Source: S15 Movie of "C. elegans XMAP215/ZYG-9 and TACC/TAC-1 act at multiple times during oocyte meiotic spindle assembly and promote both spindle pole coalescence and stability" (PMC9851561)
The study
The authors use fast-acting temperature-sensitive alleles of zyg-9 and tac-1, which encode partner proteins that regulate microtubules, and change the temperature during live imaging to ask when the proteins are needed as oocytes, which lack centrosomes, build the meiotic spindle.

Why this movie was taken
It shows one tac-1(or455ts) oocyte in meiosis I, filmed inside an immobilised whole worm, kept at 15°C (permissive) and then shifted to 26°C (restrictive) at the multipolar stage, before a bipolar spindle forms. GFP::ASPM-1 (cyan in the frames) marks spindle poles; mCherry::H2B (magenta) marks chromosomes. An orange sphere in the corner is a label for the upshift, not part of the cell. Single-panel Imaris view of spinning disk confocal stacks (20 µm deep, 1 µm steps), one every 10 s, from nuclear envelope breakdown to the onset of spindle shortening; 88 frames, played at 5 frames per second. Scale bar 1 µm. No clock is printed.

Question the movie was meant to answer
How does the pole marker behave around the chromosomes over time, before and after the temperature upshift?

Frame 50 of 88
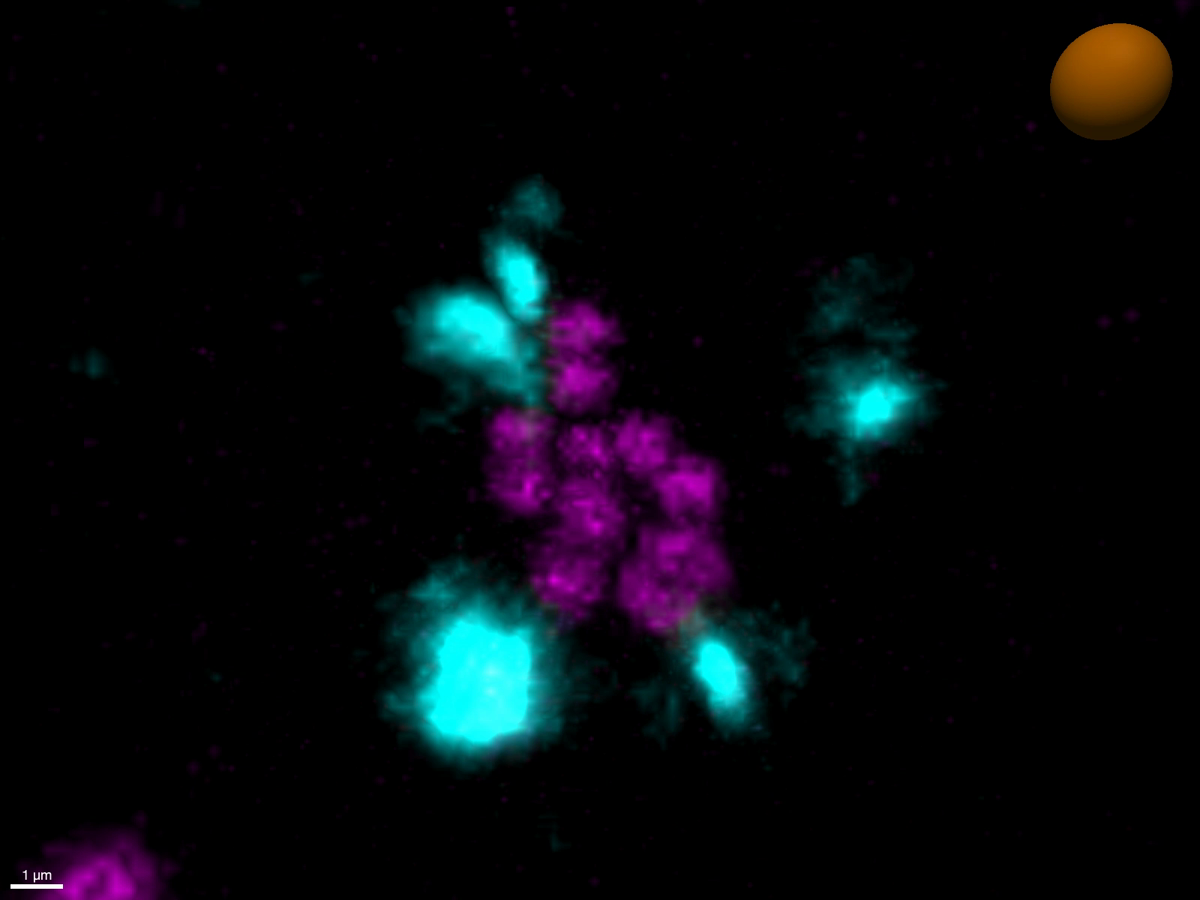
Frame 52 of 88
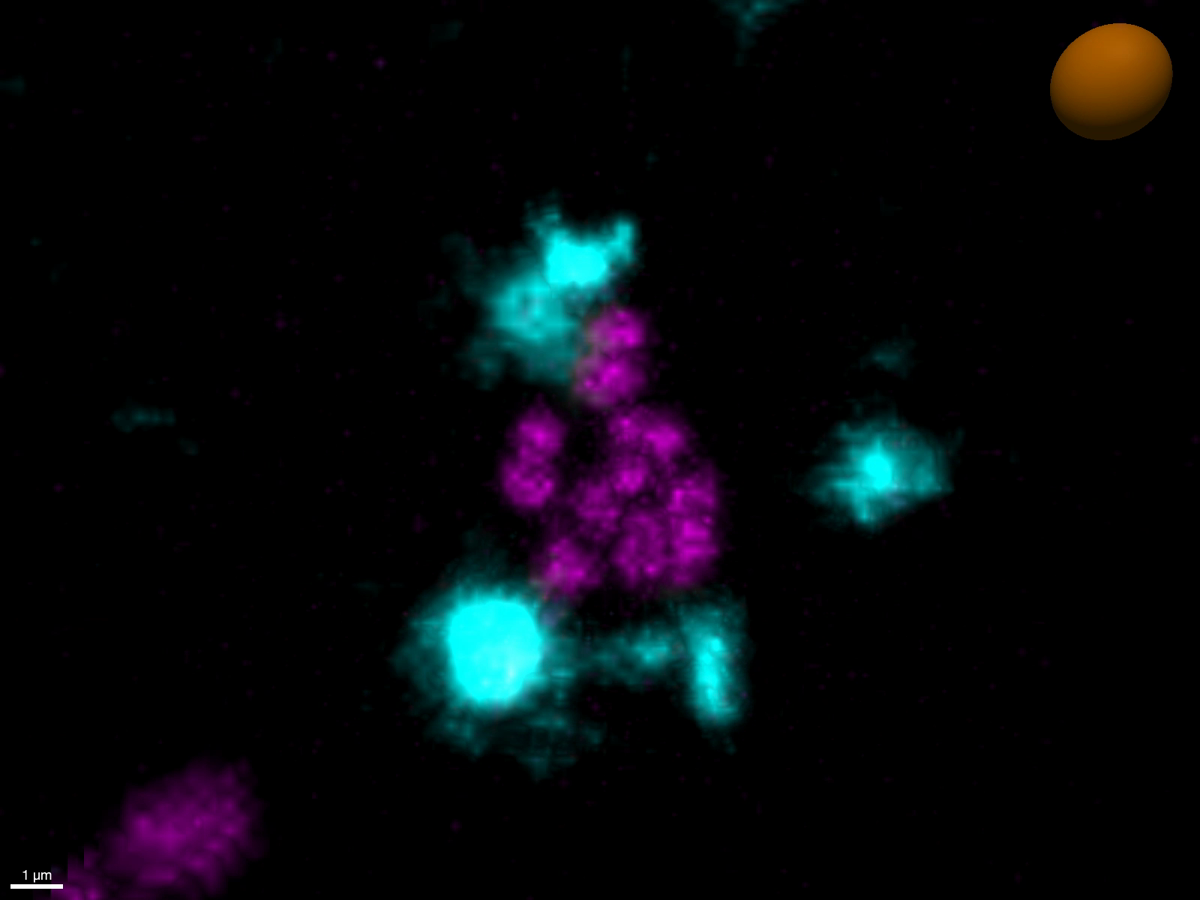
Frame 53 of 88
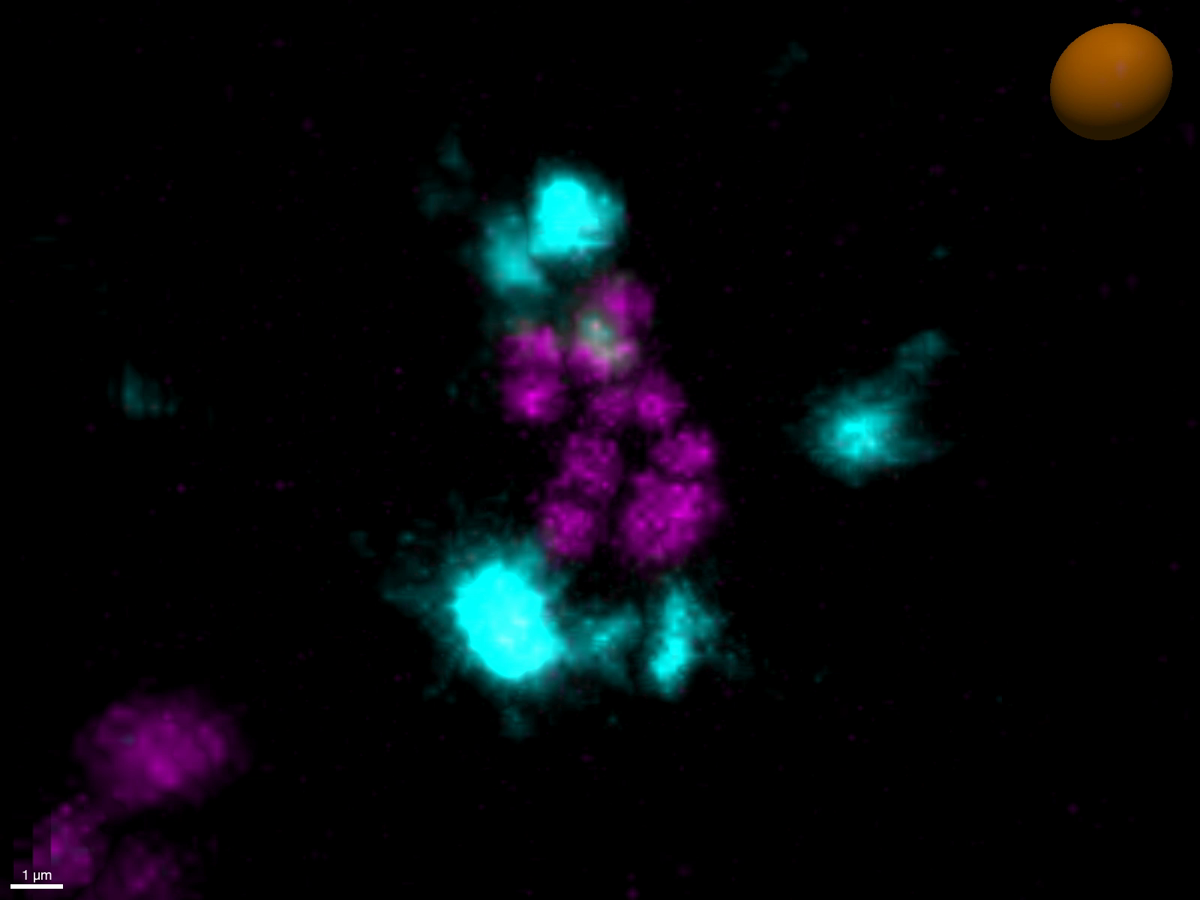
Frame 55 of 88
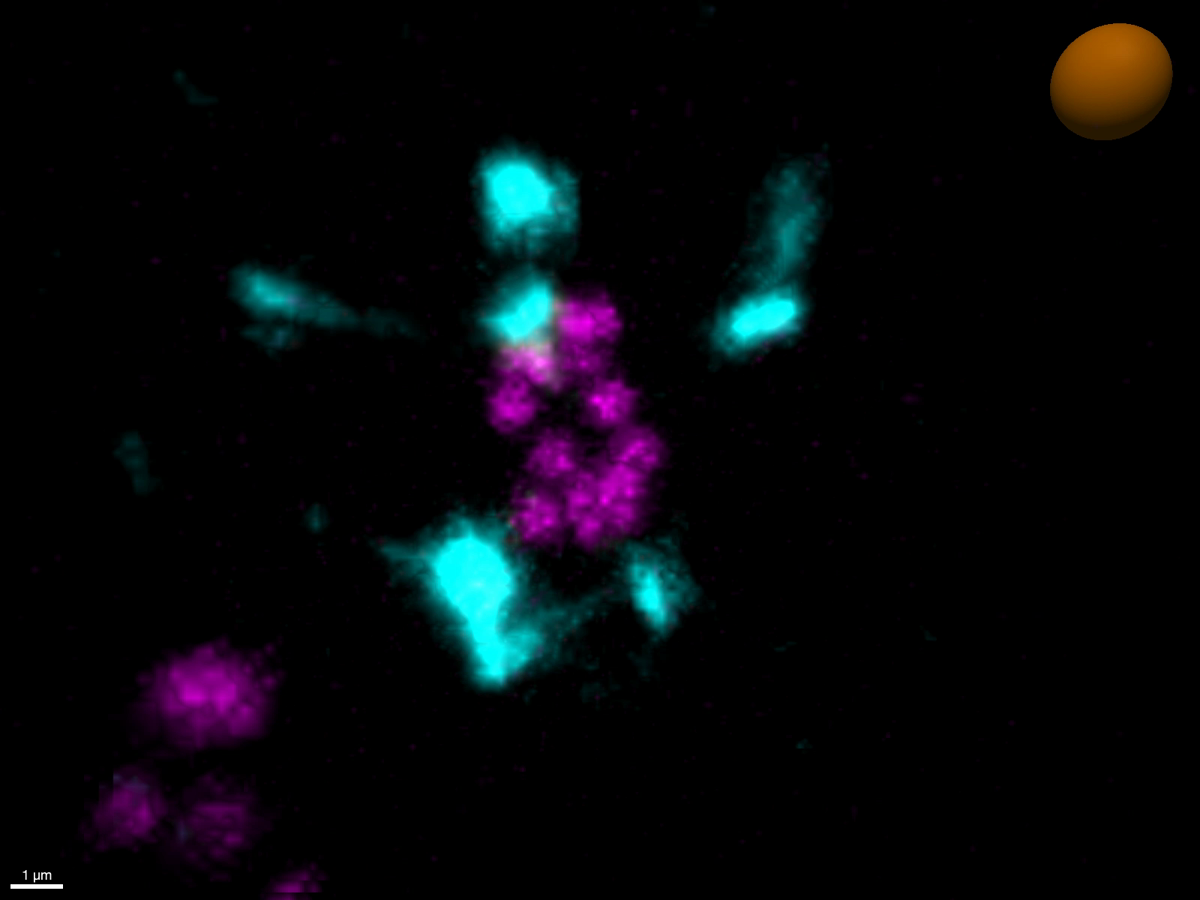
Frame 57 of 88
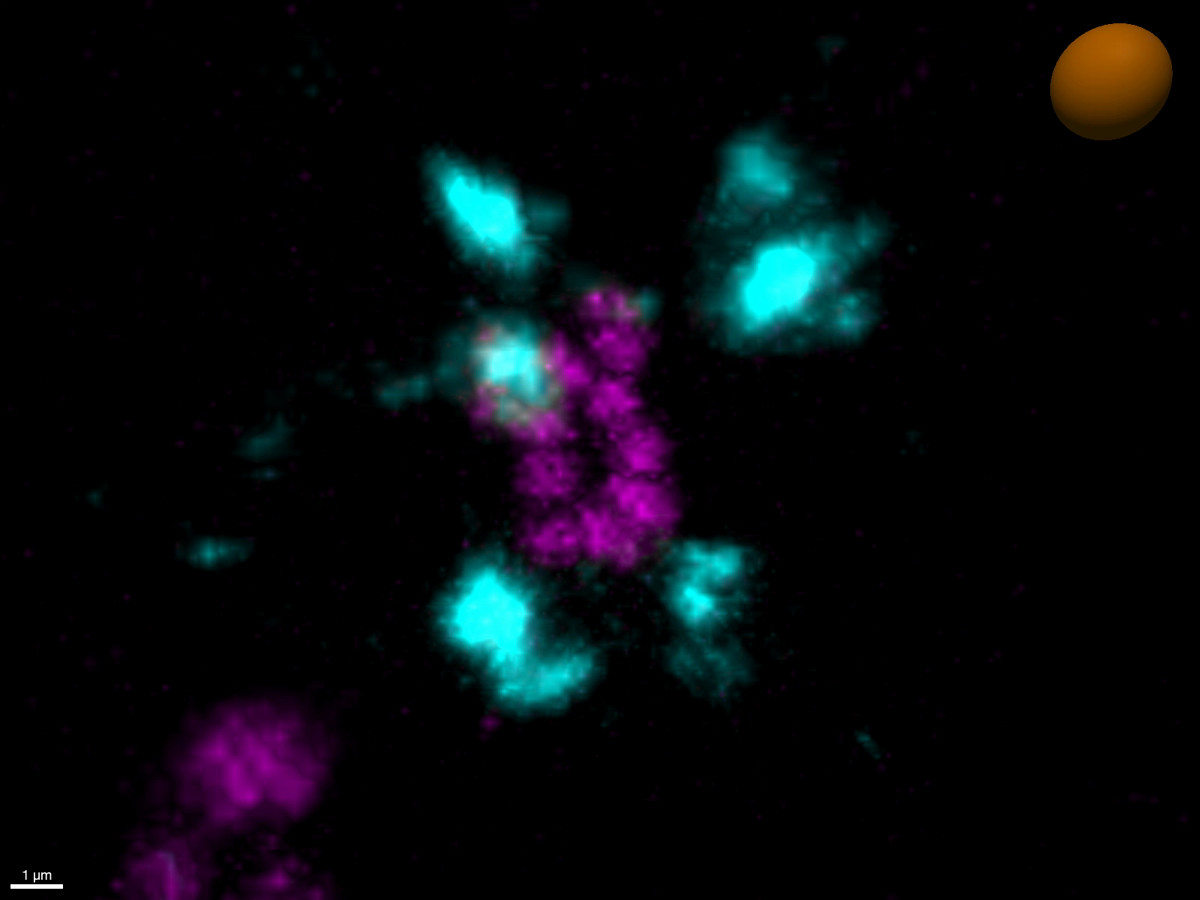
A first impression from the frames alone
Pole dominance changes hands: the largest pole breaks up, its rival grows, and the rival becomes a near-single pole. Seen: at frames 46-53 the largest GFP::ASPM-1 mass is at one end of the chromosomes, and the opposite end holds smaller, unstable foci. By frames 59-60 that mass has tailed and split, while the opposite outer pole has rounded up and become the largest. By frames 70-88 nearly all bright marker is in this second pole. Inference: a simple 'largest pole wins' rule does not fit, because the early leader lost. The near-coincident decline and growth suggests poles competing for a shared supply of minus ends or pole protein, with TAC-1 perhaps needed to hold two poles in balance. Clustering clearly still works after the upshift. Saturated signal, depth overlap and the view change after frame 60 limit this reading.

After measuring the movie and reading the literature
Leading spindle pole splits and others overtake it
In one worm egg cell losing TAC-1 function, the largest cluster of spindle-pole protein split and shrank while two other clusters overtook it, and most of the marker then gathered into one large mass; whether the clusters compete for a shared supply was not tested.

What could not be tested comes first. Competition between poles needs raw 3D intensities per pole or photoconversion, and the movies offer neither. The full sequence was seen in one oocyte and in none of four other informative ASPM-1 movies, so no claim about tac-1 oocytes in general is made.

What is seen: at frames 48-54 the lower pole holds about half of the displayed marker. From frame 55 it tails and splits, falling to 0.29 at frame 58 and 0.11-0.14 by frames 63-64. Two poles gain. The right pole, omitted by the first reader, rises from 0.10 to 0.32 and matches the old leader at frames 57-58; the upper pole leads at frames 59-62. These within-frame ratios cannot come from the zoom changes, and Fig 4I, apparently the same oocyte at fixed scale, shows the same order.

What goes against a neat handover: the lower pole led only from frame 44; upper sites were largest earlier. The upper and right poles are tied at frame 63. The jump at frames 58-59 coincides with a view change, and poles are clipped.

Later the upper and right poles become contiguous (frames 63-66) and left remnants join by frames 71-76. The final mass therefore comes from several sites. It lies beside an arc of bivalents, keeps a small separate focus and shows a cleft at frames 85-87, so a collapsed two-pole spindle is not excluded.

The best explanation is the paper's own defect, pole splitting (10 events in 5 of 5 tac-1 upshifts, 0 of 6 controls), followed by coalescence. Competition is possible but untested. Total marker relative to chromosome area is too noisy to decide. In the zyg-9 upshift the first leader is overtaken without breaking up, which weighs weakly against competition. Control poles are also very unequal before evening out, so imbalance alone is not a mutant trait, though the missing evening-out here is compatible with a role for TAC-1.

The paper marks the split in Fig 4I but does not discuss the change of leader; its montage stops before the final mass, S8 stops at 180 s after upshift, and Fig 2I has no one-pole class. Earlier work opened here reports merging and re-splitting poles after ZYG-9 loss and stable klp-18 monopoles without ZYG-9 or TAC-1. What is left as new is small: in one oocyte, being the largest pole for about two minutes did not predict survival.

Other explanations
1. Competition for a limited ASPM-1 or minus-end supply (first reader): about 15%, untested. For: L falls as R and U rise. Against or neutral: shares must anticorrelate by construction; two poles gain; total cyan per H2B area is noisy (about 215-316 over f54-64) and shows no clear fixed pool, but clipping and H2B thresholding mean it cannot exclude one. In S14 the overtaken leader keeps roughly 1.5-2.9M for most of f42-69 while the top rises from 0.4M to over 6M (not zoom-corrected); relative to the third pole it falls modestly (2.4 at f44 to 1.7 at f63), so this speaks only weakly against competition. The needed tests (raw 3D per-pole intensities, photoconversion) cannot be run on these files.
2. View or depth effect as the whole explanation: about 10%. For: view and zoom jump at f57-61 and f65-67. Against: L splits before f59 and Fig 4I at fixed scale shows the same order. It probably inflates the f58-59 step.
3. End mass is a collapsed or end-on bipolar spindle with overlapping poles: about 40%, for f77-88 only (compatible with the main explanation). For: cleft and lobes at f85-87, a residual focus, and no monopolar class among 12 tac-1 upshifts in Fig 2I. Against: bivalents lie in an arc on one side of the mass.
4. TAC-1 holds two poles in balance: not testable with one mutant oocyte. Control S13 is also very unequal (about 5M versus 0.2-1.7M at f42-50) but evens out by f67 (3.7M versus 2.9M). The early imbalance speaks against it; the later evening-out, absent here, is compatible with it.

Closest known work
Nearest: PMC9851561 (source, opened), apparently the same oocyte with the same pole marked as splitting. Left as new: only the description that the split pole had been the largest and was overtaken by two others, and the late mass.
PMC7328010 (passages opened): after zyg-9 knockdown foci merge then split repeatedly, often failing bipolarity. Same merge/split behaviour; differs in RNAi throughout and no account of which pole leads.
PMC9757581 (passages opened): acute ZYG-9 or TAC-1 loss destabilises bipolar spindle poles, while klp-18 monopoles stay intact without ZYG-9 or TAC-1. Differs in stage and in how monopoles arise; makes a stable single mass unsurprising.
PMC8963883 (not opened, abstract only): dynein loss splays poles. PMC4501430 (not opened, abstract only): mouse MTOCs fragment and regroup into two equal poles.

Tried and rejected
Absolute pole intensities rejected because zoom changes up to two- to three-fold in H2B area between adjacent frames; within-frame shares and H2B-area scaling used instead. H2B texture grain was too noisy as a zoom ruler. Simple thresholding fuses poles after f61, so seeded watershed was used, with arbitrary U/R borders. Anticorrelation of shares not computed, since shares sum to one. Total cyan per H2B area was too noisy to show either a fixed or a growing pool. Fig 4I could not be loaded as pixels and was judged by eye. S13 and S14 intensities are not zoom-corrected; only within-frame ratios are safe. S18 measurement did not run. Searches for pole competition or dominance switching returned nothing matching, a limited search.

